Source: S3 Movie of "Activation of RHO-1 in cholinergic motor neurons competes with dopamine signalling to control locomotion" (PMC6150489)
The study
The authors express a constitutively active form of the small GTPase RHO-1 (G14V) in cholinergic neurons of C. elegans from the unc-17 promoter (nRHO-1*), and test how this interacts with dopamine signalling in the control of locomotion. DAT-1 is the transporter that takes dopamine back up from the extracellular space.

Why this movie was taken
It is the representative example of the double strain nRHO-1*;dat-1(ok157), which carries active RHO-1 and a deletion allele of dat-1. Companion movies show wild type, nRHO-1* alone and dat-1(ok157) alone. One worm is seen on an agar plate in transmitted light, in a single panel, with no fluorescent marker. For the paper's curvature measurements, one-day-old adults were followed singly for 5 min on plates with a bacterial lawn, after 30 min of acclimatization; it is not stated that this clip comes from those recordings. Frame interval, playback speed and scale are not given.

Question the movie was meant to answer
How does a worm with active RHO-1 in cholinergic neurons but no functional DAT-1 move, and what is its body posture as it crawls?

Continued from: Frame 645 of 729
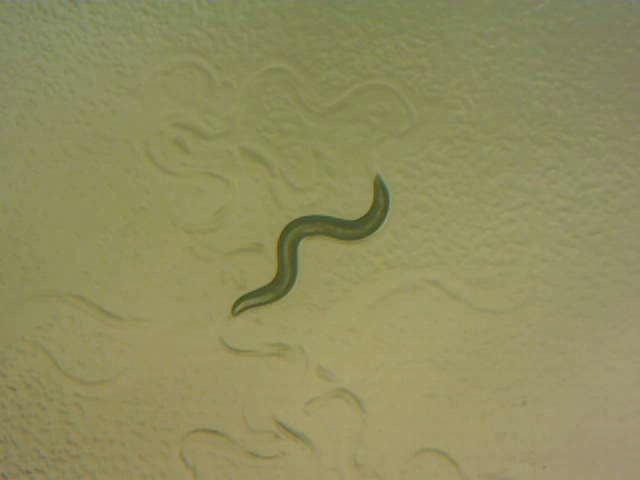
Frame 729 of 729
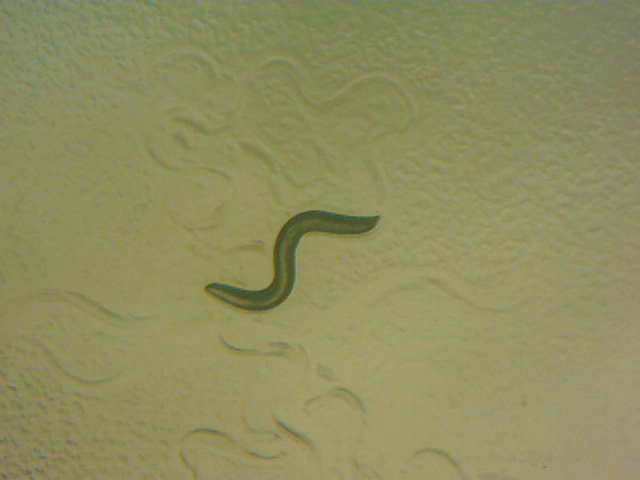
The worm finishes the bend behind its head and then nearly stalls, so progress again slows while the head is working. The tail follows the body's path by about a seventh of a body length, mostly in the first half, and scarcely moves at the end; any backward slip is too small to distinguish. The old deep bend is leaving by the tail, while the counterbend stays pinned to the agar and opens slightly as it passes behind mid-body, as the earlier counterbends did.

The neck bend deepens to the deep-bend side until it passes a right angle. The head tip then flicks the opposite way three times (around frames 681, 699 and 717) and extends after each while the neck bend persists, so these are brief head swings rather than a completed switch of sides. Head motor neurons such as SMD and RMD probably drive them over slower neck activity.

Across the movie, the double strain keeps an orderly forward wave, with no clear reversal, punctuated by slow phases and bends of variable depth. It never folds onto itself, whereas the worm in the companion clip of nRHO-1* alone is looped or coiled in nearly every frame. Loss of DAT-1 thus appears to restrain the RHO-1 posture without straightening it fully, though each clip shows one animal.

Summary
*C. elegans* crawls by exciting body-wall muscle on alternating dorsal and ventral sides through cholinergic motor neurons; known GABAergic inhibition relaxes the opposing side. The head starts each bend, and trunk circuits pass it tailward as the body slides through it.

From frames 1 to 17, this worm swings its head while its trunk scarcely moves. It crawls forward by frame 87 and continues to 145. By 241 it nearly stalls while forming its deepest neck bend (about 170 degrees), which reaches mid-body at 321 and sends the worm onto a new course. Slow forward crawling then continues, with counterbends formed around 265–333 and 483–577 and deep-side bends around 349–451 and 593–667. Progress slows again near the end. The worm advances about 1.8 body lengths along its path, with no clear reversal. The plate is repositioned around frames 17, 147–149, 335–337, 483–487 and 645, and those jumps are not crawling.

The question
The double strain crawls forward slowly per frame, with an orderly head-to-tail wave and short stalls. Its posture is strongly but variably bent: deep-side bends turn the body about 100–175 degrees, those of the other side about 70–105. It does not coil or become paralysed.

The companion clips place this posture between extremes. Wild type and *dat-1(ok157)* alone are straighter: their typical bends turn about 60 degrees against about 95 here, and head and tail lie about 0.9 body length apart against 0.75. The nRHO-1* worm is looped or coiled onto itself in about 90% of sampled frames; the double strain never is. Coiling returns in most frames when genomic *dat-1* is restored, or when *cat-2*, needed to make dopamine, is mutated. Loss of DAT-1 therefore probably suppresses the RHO-1 posture partly, through dopamine. In other work, excess dopamine in *dat-1* mutants inhibits motor neurons through DOP-3 (PMC6513266), but this movie does not test that receptor. Each clip shows one animal, and no scale or frame interval allows speeds to be compared.

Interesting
1. The head builds nearly every bend, on both sides, by curling, partly relaxing and curling again (frames 17–87, 149–241, 265–333, 349–429, 487–577, 585–643). Wild-type head casts are driven by SMD neurons and nested in the crawling cycle (PMC7014571), so this may be normal head casting; active RHO-1 could still enlarge it. The pattern is fairly certain, the cause a guess. Calcium imaging of SMD and RMD with curvature tracking in all four genotypes would test it.

2. Forward progress almost stops late in, or just after, two neck bends (about frames 209–245 and 693–729) while the head keeps swinging. Head casting may go with a slow state set by dopamine, or deep bending may limit propulsion. Confidence is low, as crawling was brisk while another bend deepened (429–457). Many timed recordings, including *dat-1;dop-3* animals, could separate these.

3. The worm ends heading nearly opposite to its start without a clear reversal, because bends on one side turn it further throughout, though the gap narrows late. Bends on the two sides are similarly tight in the front half, but all three counterbends that pass mid-body flatten just behind it, while the deep-side bends stay tight further back. This could be gradual steering, a dorsal-ventral difference in trunk excitation, or stiffness near the vulva. The turn is clear and its cause is not. Locating the vulva, and tracking many worms on uniform food, would show whether turns and flattening favour one side.

